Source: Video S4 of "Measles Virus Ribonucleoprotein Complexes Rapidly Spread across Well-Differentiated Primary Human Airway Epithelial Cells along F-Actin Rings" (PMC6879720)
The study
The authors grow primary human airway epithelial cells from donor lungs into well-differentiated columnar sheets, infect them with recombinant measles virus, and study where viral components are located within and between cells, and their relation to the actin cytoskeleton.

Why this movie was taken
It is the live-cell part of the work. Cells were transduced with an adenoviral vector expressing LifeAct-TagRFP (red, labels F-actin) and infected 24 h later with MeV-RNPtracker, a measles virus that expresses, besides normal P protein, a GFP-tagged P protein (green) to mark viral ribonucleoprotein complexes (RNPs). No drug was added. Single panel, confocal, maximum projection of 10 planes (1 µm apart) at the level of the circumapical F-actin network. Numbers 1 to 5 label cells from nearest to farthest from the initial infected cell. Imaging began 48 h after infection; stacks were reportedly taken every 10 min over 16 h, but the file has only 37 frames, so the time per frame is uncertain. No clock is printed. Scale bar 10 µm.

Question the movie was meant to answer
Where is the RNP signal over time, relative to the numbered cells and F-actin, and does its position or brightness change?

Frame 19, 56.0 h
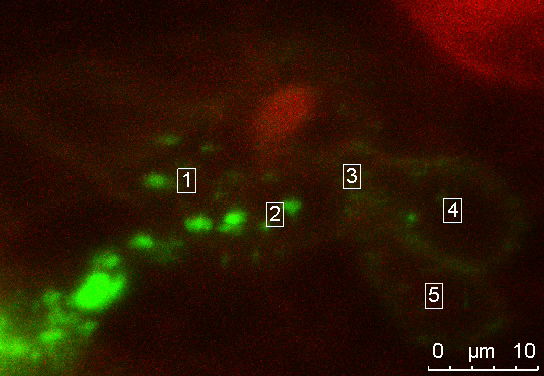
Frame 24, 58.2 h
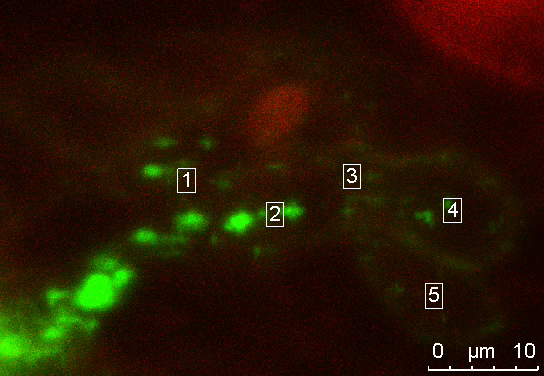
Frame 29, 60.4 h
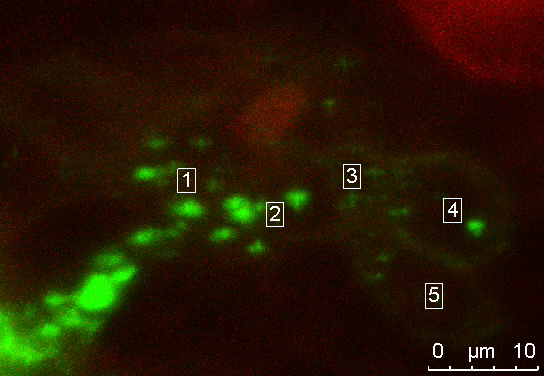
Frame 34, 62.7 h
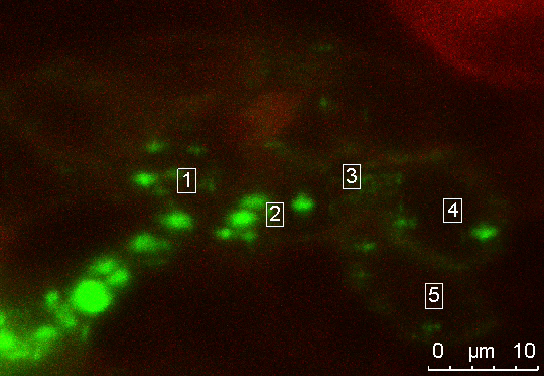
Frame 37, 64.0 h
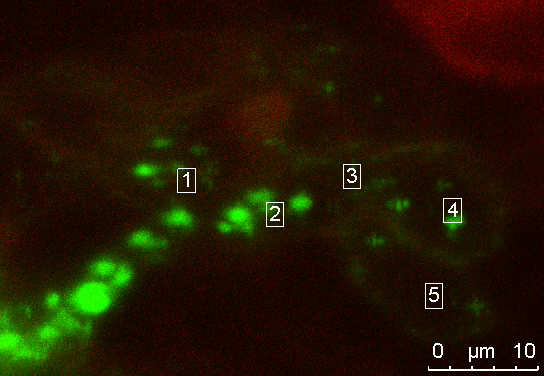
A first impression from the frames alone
The large body extends a rod along the chain axis, then the rod becomes a separate lobe while the parent rounds up. Seen: the body is elongated along the chain for hours. It shows a lobe at 58.2 h and a short rod from 58.7 to 60.9 h; at 61.3-61.8 h the rod shortens into a rounded lobe and the parent becomes nearly spherical. Established: measles N/P inclusions can behave as liquid-like condensates, for which spontaneous budding is unfavourable because it adds surface. Inference: a directional pull, confinement along a border, or loss of a tether may stretch and then release the body. This would be a possible way for an anchored inclusion to release RNP clusters toward the next cell. A separate overlapping body sliding into view is the main alternative.

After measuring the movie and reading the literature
Spot beside measles inclusion predates its apparent budding
In the one event filmed, a large measles virus protein body seems to push out a rod and pinch off a lobe, but a separate-looking spot already sat on that flank about 13 frames earlier, so new budding is not shown, although later exchange or splitting of material cannot be excluded.

The needed tests of division (single planes, fast imaging, signal balance) cannot be run on this file: several hundred pixels of the body are saturated and every frame is a maximum projection. There is one event, in one body, in one movie; the two other movies opened are fixed stacks.

The shape sequence is real. The body is elongated for hours, a lobe stands out at frame 24, a rod links the two through frame 31, and from frame 32 there are two objects. The parent's core is nearly circular in 6 of 6 frames after separation (axis ratio 1.02-1.11, from 1.86 at frame 23).

The account of a newly extruded rod is not supported. A separate-looking spot is already present on that flank in 12 of 13 frames from 11 to 23, before the claimed start. The same detector finds nothing on the lower-right rim in those 13 frames, and fires on this flank in only 2 of 10 earlier frames. Nor does the lobe set off toward the next cell. It stays within a box of about 0.6 by 0.5 µm in 14 of 14 frames, while the parent shifts about 0.6 µm the other way as it rounds.

Some measurements go against my own reading. The spot does not brighten smoothly: after subtracting the parent's halo it is level to frame 21, rises slightly, then steps from 129 to 217 at frame 24, while the saturated core shrinks from 663 to 537 pixels by frame 25. That could be the parent uncovering its neighbour, or material moving between them. The spot cannot be followed securely in frames 19-23, when it lies on the parent's edge. I also looked for a depth change at the separation: 36 other spots show none in common, so a focus shift is not a good excuse. Fixed stacks give only weak support for hidden overlap.

What is seen is a flank spot that predates the rod, and a parent that rounds and backs away. That the early spot and the late lobe are the same independent object is inferred (about 55%). Contact, exchange and re-separation is the main rival (about 28%); a directional pull is unlikely (about 7%). The cause is untested.

The source paper shows the body in Fig. 7 but discusses only the leading puncta. The nearest work opened, on metapneumovirus inclusion bodies, counts fusion and fission directly; rabies bodies eject RNP puncta. All that would be new is one slow, unproven case in measles-infected airway cells, so I score it low.

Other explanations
1) The spot touched or merged with the body, took up material, and separated again (partial fusion then fission). For: spot lies on the edge in frames 19-23; flank flux rises 66% at 23-24 as the core shrinks; a bridge persists in frames 25-31; the parent is round in 6 of 6 frames after separation. Against: bridge may be blur; no mass balance. About 28%.
2) New extrusion by a directional pull or tether toward the next cell (first reader). For: rod lies along the chain and the spot signal steps up at frame 24. Against: flank spot already there in 12 of 13 earlier frames; no advance of the lobe in 14 of 14 frames; no matching red structure. About 7%.
3) Overlap of bodies at different depths or a focus change. For: in fixed stack S2, 20-37% of neighbouring pairs (44-51 pairs per window) differ by 3 or more planes; S3 0-17% of only 4-6 pairs. Against: connected projection blobs hiding 3D-separate bodies are 0-3 of 24-32 in S2 and 0 of 11-16 in S3; across 36 other spots the median log change at step 31-32 is 0.001 and at 23-24 is -0.008, so no field-wide dimming or brightening. Local overlap is still possible. About 10%.

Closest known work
Nearest: PMC9239117 (opened at passages): HMPV inclusion bodies labelled with mCherry-P undergo frequent, counted fusion and fission in live Vero cells, fission increasing from 24 to 72 h. Same: P-labelled viral bodies that appear to join and split. Differs: virus, cell line, images every 25-30 s. Left as new: only a possible single, slow, unproven case in measles-infected primary airway cells.
PMC5498545 (opened at passages): rabies Negri bodies fuse, deform, fragment more with cytochalasin D, and eject RNP puncta without needing the cytoskeleton. Differs: seconds scale, other virus, microtubule transport afterwards.
PMC10653870 (opened at passages): HMPV bodies change shape while passing between cells through extensions. Differs: extensions, cell lines.
PMC11392044 (opened at passages): PIV5 bodies become fewer and larger, fusion inferred.
Searches for a measles condensate study returned no primary one; such papers recalled from memory were not tested.

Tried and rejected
Gradual brightening of the flank spot: claimed in my first draft from raw grey values; withdrawn, because halo-subtracted signal is a plateau (86-119) then a step at frame 24. Depth change at 31-32: claimed from a few spots; withdrawn, since 36 spots show no common direction (median 0.001), although the scatter at that step (0.024) ranks among the eight largest. Beaded rod: two peaks in only 2 of 7 rod frames with the smoother filter (28 and 31); a sharper filter gives two or more in all frames 24-31, but the peaks change place between frames, so beads are not established. Censored three-component fit: components swapped before frame 27; saturated core; flux 56k to 58k for the lobe and 440k to 377k for the parent at 31-32 would not match simple transfer, but is unreliable. Red kymograph: no matching structure, weak because red bleaches. Flank detector: also fired in frames 1 and 6 when the core was small.

